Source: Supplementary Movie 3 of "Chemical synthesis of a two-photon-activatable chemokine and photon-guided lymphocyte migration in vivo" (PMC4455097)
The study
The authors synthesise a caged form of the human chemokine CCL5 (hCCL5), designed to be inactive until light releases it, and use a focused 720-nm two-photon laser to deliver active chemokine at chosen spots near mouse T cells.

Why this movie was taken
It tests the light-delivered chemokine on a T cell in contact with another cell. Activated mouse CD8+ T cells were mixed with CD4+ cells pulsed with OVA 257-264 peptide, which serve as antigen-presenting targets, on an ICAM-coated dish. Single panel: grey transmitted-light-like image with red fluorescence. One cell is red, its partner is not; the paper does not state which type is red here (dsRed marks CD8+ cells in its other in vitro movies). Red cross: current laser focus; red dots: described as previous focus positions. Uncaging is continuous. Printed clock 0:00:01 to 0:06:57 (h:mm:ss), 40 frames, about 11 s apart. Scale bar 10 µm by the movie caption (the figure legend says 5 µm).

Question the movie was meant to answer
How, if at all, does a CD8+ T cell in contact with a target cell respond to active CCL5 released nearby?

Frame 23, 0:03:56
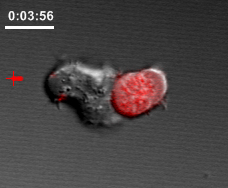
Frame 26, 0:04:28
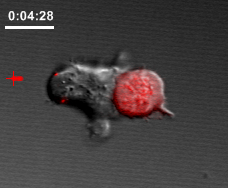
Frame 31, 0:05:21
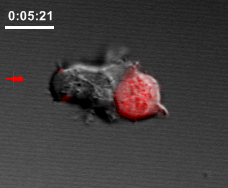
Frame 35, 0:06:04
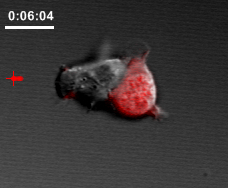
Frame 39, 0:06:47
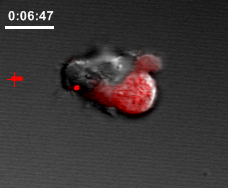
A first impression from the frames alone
Surface ruffles travel away from the contact while the cell body moves toward it. Seen: the lower knob (from 4:07) and the upper upright ruffle (from 4:28) both arise near the contact. They then shift toward the cell's source-facing end, by roughly 2-4 µm by eye, before fading or lagging, while the source-facing edge moves the opposite way. Established: rearward flow of ruffles and cortex away from the front is typical of crawling or spreading lymphocytes. Inference: the unlabelled cell's functional front is its contact face and its source-facing end is its rear. Its retreat from CCL5 may then be rear retraction of a cell advancing on its partner, with no repulsion involved. The notes describe these ruffles only as appearing and disappearing.

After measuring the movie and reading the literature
Surface ruffles slide backward from a cell contact
In one cell pair, two surface folds on the unlabelled cell really do move about 4 µm away from the contact while its body shifts the other way; this looks like the rearward surface flow already filmed in killer T cells, and it does not settle whether the chemokine repels the cell.

Untested first: no actin or surface marker separates cortical flow from a travelling wave, no cell pair was filmed without uncaging, and the paper does not state which cell is red. The one available check on the wider reading came out against it, as described below.

In the single stable pair filmed, two of two named ruffles on the unlabelled cell move away from its contact. The upper one is convincing. It draws an unbroken oblique line in the kymograph over 22 px (4.5 µm, frames 26-36), slowing from about 63 to 27 nm/s. Base and tip travel together, so it is not a flap leaning over. The lower knob moves 3.7 µm the same way but also shrinks into the cell and is lost for two frames. Body texture shifts the other way; a rigid fit to it predicts both ruffles moving toward the contact, the opposite of what they do. A speck on the dish is steady. The source-facing edge withdraws 12 px, leaving thin filaments that look like retraction fibres.

The likeliest cause is rearward cortical flow from the contact-side edge. That is inference. A contact-facing front with a source-facing rear is plausible for this one cell. 'Advancing on its partner' is weak: the interface gained about 1 µm at some rows and lost ground at row 90, and the cell mostly shortened. The red cell's later push may add to the withdrawal.

Movie 4, the only other pair opened, also shows contact-side features moving toward the body, at about 42-101 nm/s while the body moves 8-25 nm/s. My first look used bands that missed the neck. But that neck is thinning as the cell disengages, and the cell later extends toward the source. Motion away from a contact therefore does not by itself prove that the contact is the front, nor does it decide whether CCL5 repels. Neither of the two single-cell movies opened shows a rearward ruffle; in Movie 8 flank features move forward with the body.

The source paper reports insensitivity of stably engaged cells, and attributes it to cytoskeletal rearrangement and receptor recruitment, without ruffles or flow. Figure 2c skips this sequence, and Supplementary Figure 4 is a transwell plot. Killer T cell conjugates on ICAM-1 were already shown to carry ruffles rearward from the target, faster, with uropod withdrawal. What is left is one slow example with the chemokine source at the presumed rear: a reason not to read the withdrawal as repulsion, and not a new behaviour.

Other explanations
1) Travelling wave or serial replacement without material flow (about 15%): for, no marker, 10.7 s interval, remodelled lower knob; against, upper-ruffle steps of 1-4 px are smaller than its width and the line is unbroken.
2) Retraction of contact-side protrusions into the body (about 12%, and part of the lower knob's path): for, the knob moved 15 px inward as it shrank, and Movie 4's neck thins while its features move bodyward; against, the upper ruffle slides along the margin and stays tall.
3) Bending flap (about 3%): against, base and tip moved alike.
4) Focus change or drift (about 3%): against, steady speck and opposite body motion.
5) Rigid turning (about 2%): for, the body drifts upward; against, the rigid fit predicts the wrong direction for 2 of 2 ruffles.
6) For the retreat alone: squeezing by the red cell may contribute after about frame 36 but ruffle motion starts at frame 26. Repulsion by CCL5 is untested; Movie 4's unlabelled cell extends toward the source, against general repulsion.

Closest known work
PMC4448150 (opened, passages), nearest: OT-I killer T cells on ICAM-1; ruffles move from leading edge to uropod, and the same rearward movement persists in target conjugates, 0.31±0.089 µm/s; the uropod retracts. Same: direction, setting, rear withdrawal. Differs: DIC of large flaps at about 0.03-0.06 µm/s, 5-10 times slower; CCL5 released behind the cell; cell type uncertain. Left as new: only the position of the chemokine source, in one pair.
PMC12849310 (opened, passages): detached Dictyostelium, retrograde surface waves and cortical flow slowing toward the rear. Same: travelling surface deformation that slows. Differs: organism, no partner.
PMC12936205, PMC4956410, PMC5778112 (not opened, abstracts): flow at the synapse face, not flank ruffles.
PMC12259268 (not opened): chemotaxis overriding killing, a different question.

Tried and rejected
Rejected: bending, drift, noise, rigid turning, red-cell origin of the ruffles (late red values up to 8 in the upper band come from the adjacent red protrusion).
Corrected: my first version called Movie 4 negative. Its flank bands missed the neck; bands along the neck show bodyward motion. I also wrote that lower interface rows moved back; the rows that did were the middle ones (84-95).
Against the reading: Movie 4's cell shows such motion while disengaging; Movie 7 showed no travelling ruffle and Movie 8's flank features moved forward with the body, so rearward motion was not seen in 2 of 2 single cells (weak negatives, no such tall ruffles there); interface gain is about 1 µm at most and negative at row 90; the rigid fit has residuals up to 4.7 px; the lower knob was lost in frames 30-31, and a fixed box lost it after frame 27.
Not counted: an earlier event (frames 7-20) in which the right limit of a broad upper band moved from x 123 to 76 while the source-facing edge did not retreat; shrinkage is as likely as travel.

